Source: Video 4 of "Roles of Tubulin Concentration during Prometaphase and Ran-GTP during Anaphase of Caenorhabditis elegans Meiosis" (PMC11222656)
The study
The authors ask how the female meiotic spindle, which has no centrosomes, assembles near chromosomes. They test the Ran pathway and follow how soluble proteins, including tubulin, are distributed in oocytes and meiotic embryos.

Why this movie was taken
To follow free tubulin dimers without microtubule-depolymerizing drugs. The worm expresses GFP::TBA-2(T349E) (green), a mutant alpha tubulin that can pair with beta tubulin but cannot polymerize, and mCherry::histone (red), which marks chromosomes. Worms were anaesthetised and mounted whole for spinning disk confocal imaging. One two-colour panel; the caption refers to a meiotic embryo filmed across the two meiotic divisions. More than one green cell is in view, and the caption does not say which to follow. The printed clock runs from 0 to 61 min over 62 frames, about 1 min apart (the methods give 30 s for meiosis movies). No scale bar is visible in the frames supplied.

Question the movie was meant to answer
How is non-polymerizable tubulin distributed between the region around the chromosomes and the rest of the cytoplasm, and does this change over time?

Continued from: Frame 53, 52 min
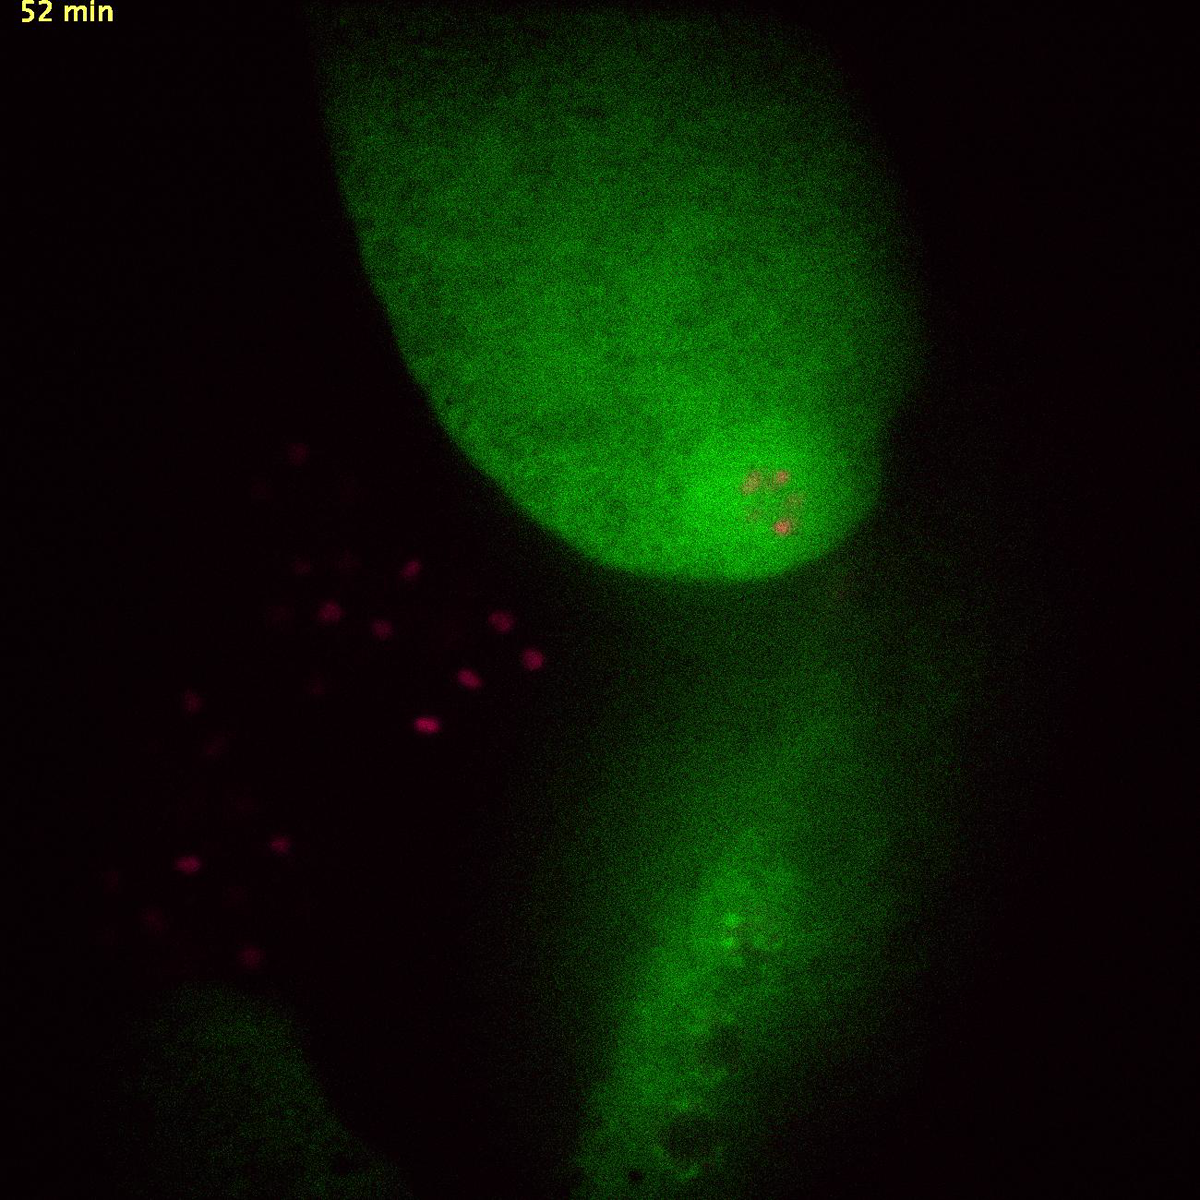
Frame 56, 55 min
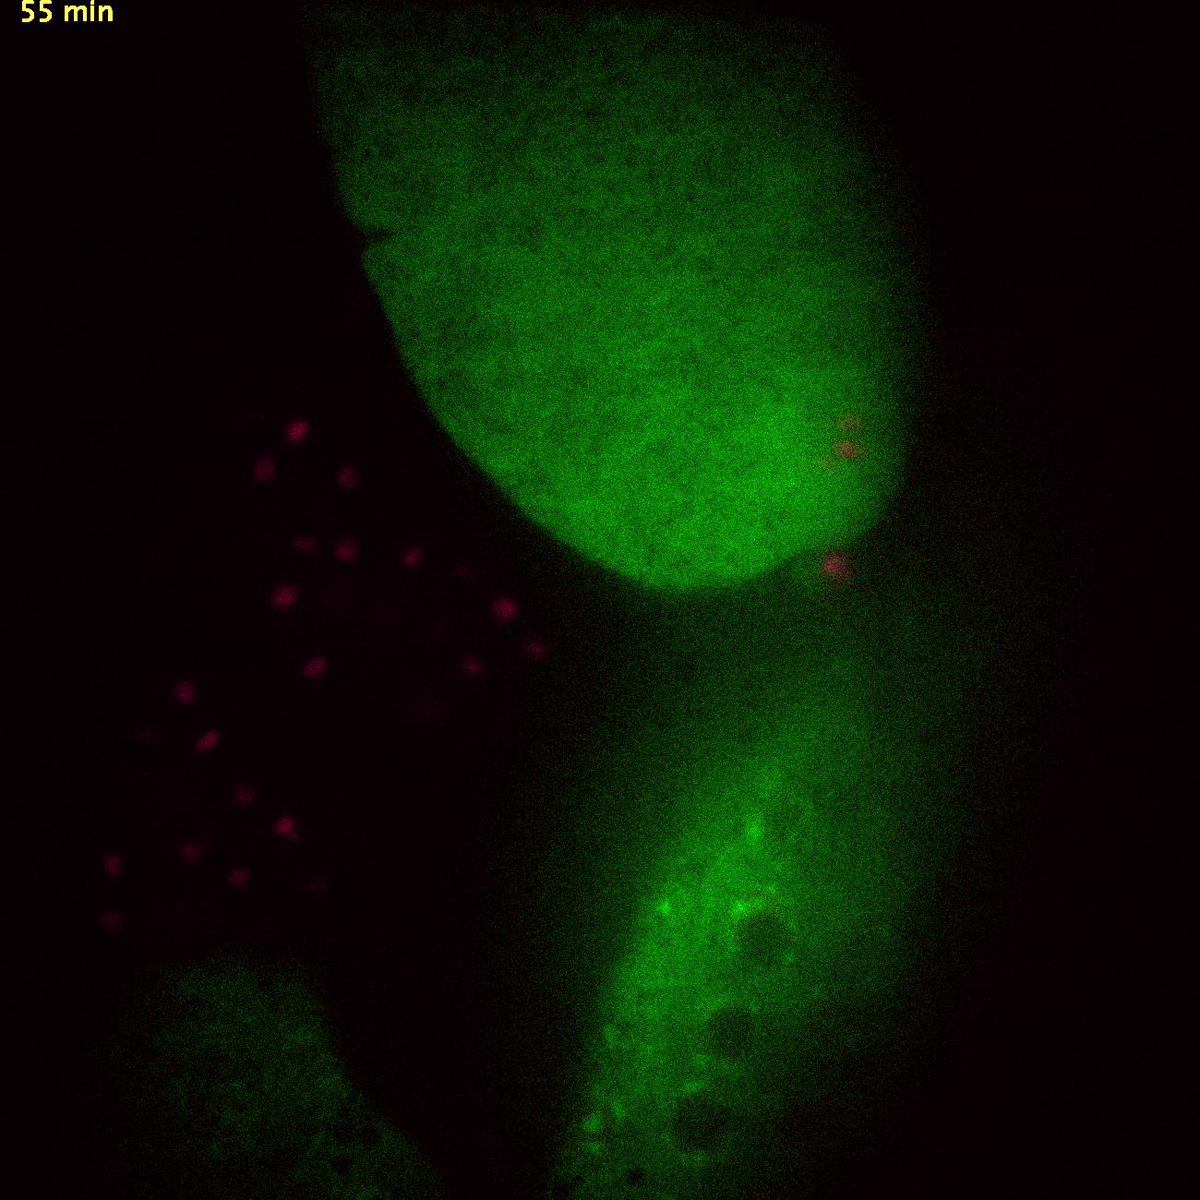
The embryo is probably becoming contractile as it approaches or enters anaphase II. At 53 min, before the focal plane shifts, its cortex dips near the first polar body and a small notch begins on the opposite flank. The notch sharpens through 55 min. Two separate ingressions fit the broad actomyosin contraction known to accompany polar body extrusion, although squeezing remains possible.

The retained chromosomes move toward the lateral cortex, away from the polar body. They form about four masses at 54 min, perhaps in two short rows, but only two remain sharp a minute later, so anaphase II is not established. The histone mass outside now lies in a cortical pocket beside faint tubulin-containing cytoplasm, strengthening its identification as the first polar body.

Free tubulin still forms a clear zone at 53 min, then becomes weaker and more diffuse. The focal jump at 54 min confounds that drop, but the zone softens further by 55 min while the sperm pattern holds. This hints at another anaphase-linked loss, though the chromosomes are also leaving focus.

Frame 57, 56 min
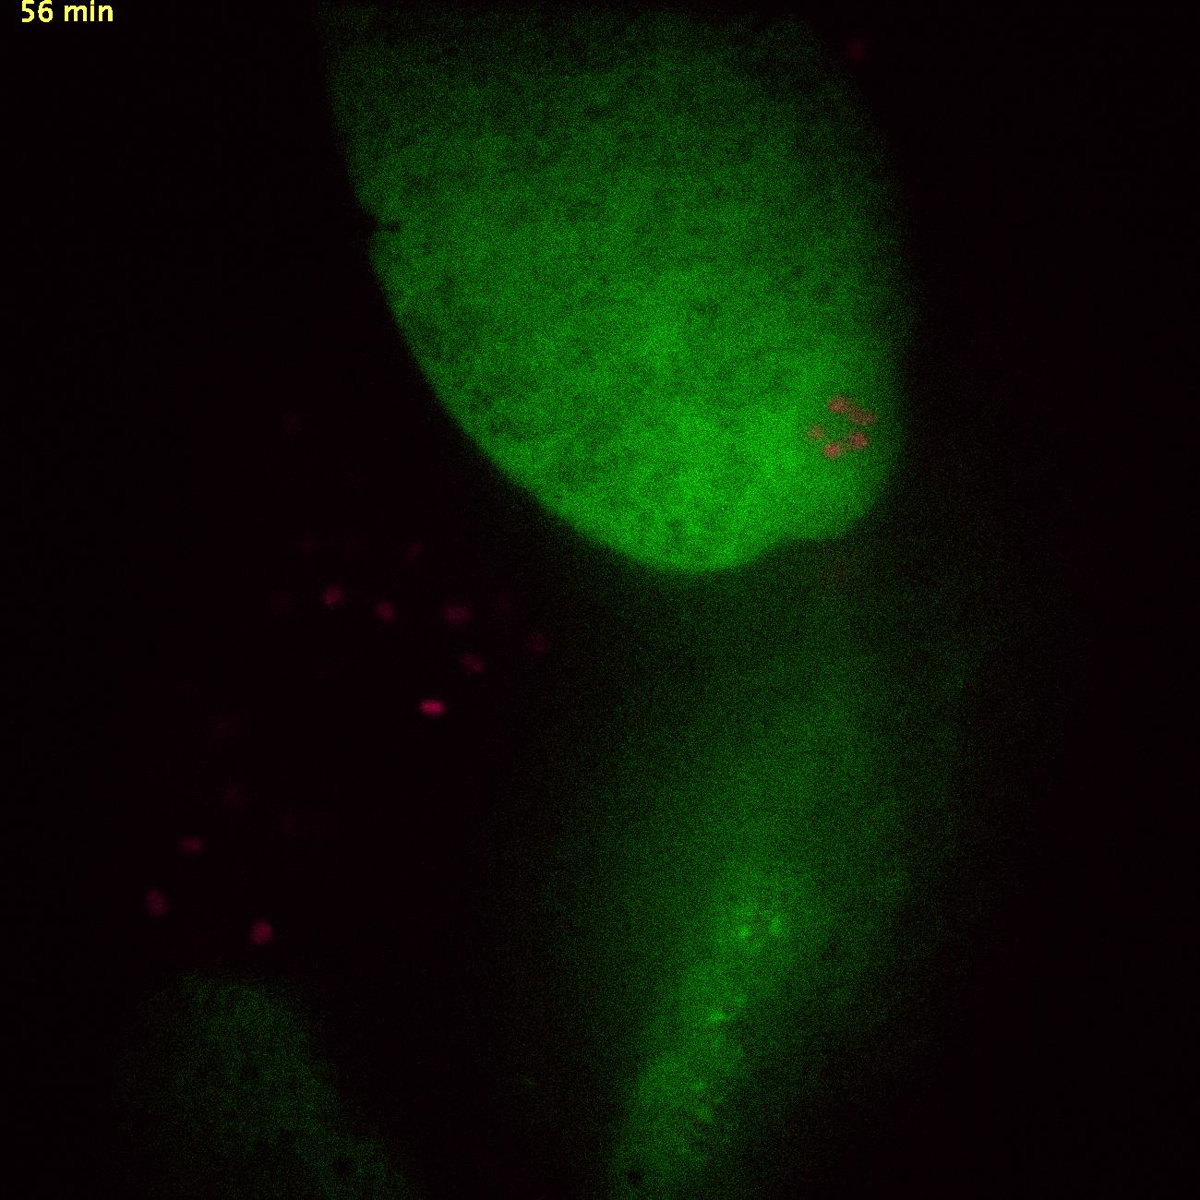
The embryo's retained chromosomes are either still on a meiosis II plate or form one anaphase II set seen end-on. They come into focus as an open ring of about five masses, one elongated enough to be two, which fits six. The short rows at 54 min were therefore probably a tilted view of this ring, not separating sets. A sister set could lie above or below it, so anaphase II remains unproven.

Free tubulin no longer forms a distinct zone around the ring, although the zone was clear around a similar ring at 52 min. With the chromosomes now sharp, their defocus cannot explain the weaker contrast, which strengthens the case for another loss of enrichment. The caveat is a large focal jump: the neighbour's nuclei, many sperm and the first polar body leave view together, and this plane may cut the spindle region differently.

The flank notch persists through the jump, so it is probably a real cortical ingression.

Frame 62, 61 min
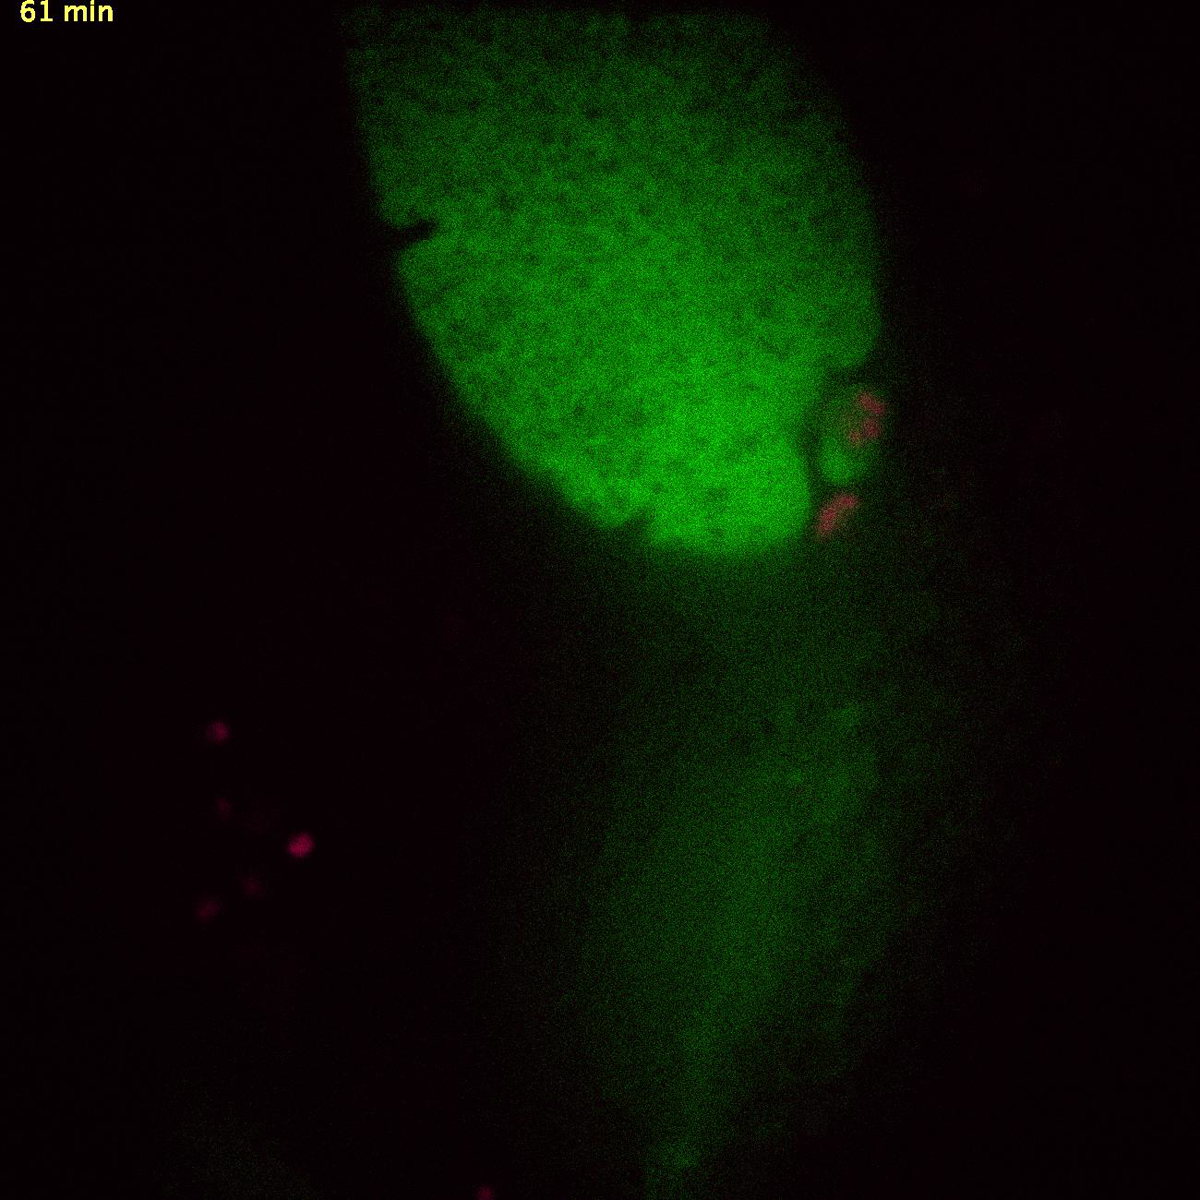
The embryo is probably extruding its second polar body. The chromosome ring stays beside the lateral cortex, draws into a tighter group by 60 min, and at 61 min lies inside a small rounded lobe almost cut off from the embryo by a tubulin-poor cleft. This favours the ring being the outer anaphase II set seen end-on, rather than a plate. Its retained sister set is not in view, so segregation is inferred, and complete scission is not shown. The cleft appears with a focal jump that also changes the germline and sperm, so it may have formed earlier, out of plane.

The histone mass of the first polar body returns from 58 min and sits next to the lobe. The flank notch deepens and another ingression forms at the embryo's end by 59–60 min, before the jump, supporting global cortical contraction.

Free tubulin does not gather at the ring. By 57–60 min the ring sits in a tubulin-poor patch, only about half as bright as the cytoplasm on its inner side, and in the lobe at 61 min tubulin is dimmer over the chromosomes than in the free cytoplasm beside them. Chromatin or packed microtubules may displace it, and nearness to the cell edge adds to the dimming. This fits loss of enrichment at anaphase II, although the retained set cannot be checked.

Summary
The C. elegans oocyte builds an acentrosomal spindle beside its chromosomes, divides twice and normally discards one chromosome set each time. Here the cell was probably ovulated and squeezed through the spermatheca by surrounding somatic tissue (0–9 min), past the syncytial germline of the gonad arm. Its chromosomes, probably six bivalents, stayed grouped as if on a meiosis I spindle until about 26 min. Free tubulin dimer formed a broad zone around them, hinted at from 2 min, clear from 8 min and traveling with them as the cell deformed.

Anaphase I separated two sets at 27–31 min while the zone faded. Cortical buckling and a cleft followed (32–38 min), probably producing the first polar body. The zone returned around the retained chromosomes from about 42 min and persisted to 53 min, during probable meiosis II spindle assembly and metaphase. It then faded again. By 61 min a chromosome-containing lobe was nearly cut off, probably the second polar body. Fertilization, anaphase II separation and final scission were not directly seen.

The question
The movie answers the question partly. Non-polymerizable tubulin is clearly concentrated around meiotic chromosomes: the 8 and 52 min frames show a zone wider than the chromosomes and brighter than the cytoplasm. From 9 to 24 min it stays roughly 1.3 to 1.5 times the surrounding cytoplasm once uneven illumination is allowed for. The chromosomes themselves are dimmer than the zone, so dimer fills the space around them rather than binding chromatin. Because this tubulin does not join the lattice, the zone probably reflects soluble dimer, not fibers.

The enrichment does change. It is weak at 31 min, absent at 33 min around a retained set still in focus, and restored from 42–44 min, which suggests cell-cycle control. The second loss (54–61 min) is less secure, because focal jumps intervene and the retained set is unseen; the visible ring then lies in tubulin-poor cytoplasm close to the cell edge. The movie gives no absolute concentrations and does not test Ran or any other mechanism.

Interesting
1. Dark inclusions in the embryo lie mostly outside the tubulin zone. Other work reports that ER sheets envelop the spindle and that ER, mitochondria and yolk are kept out of it through metaphase I [PMC12495482], which could leave more volume for soluble protein. A companion movie is captioned as showing an unrelated GFP fusion concentrating in the same volume and dispersing with the ER envelope at anaphase I, which favors a general volume effect over tubulin-specific recruitment. Confidence is moderate for this cause. Forcing ER into the spindle, as that study did, while measuring free tubulin would test it directly.

2. The germline nuclei exclude dimer, yet several GFP foci surround single nuclei (25 and 31 min). These foci are much less obvious around sharp nuclei at 12–13 min, so they may build up with time, although different nuclei are in view. They could be germ granules, tubulin aggregates or autofluorescent bodies; centrosomes are unlikely at that number. Confidence is high that the foci exist and low on identity. Markers for P granules, plus a worm without GFP and a shorter time under anesthetic, would distinguish them.

3. The cortex ingresses away from the polar-body site: a flank notch starts at 53 min and persists to 61 min, with another at the embryo's end by 59–60 min. Actomyosin-driven ingressions throughout the cortex are known during meiosis I polar body extrusion [PMC10569601]; the same around anaphase II is likely here, though squeezing by the uterus remains possible. Imaging myosin and membrane in dissected embryos, with and without myosin or RhoA depletion, would separate these.

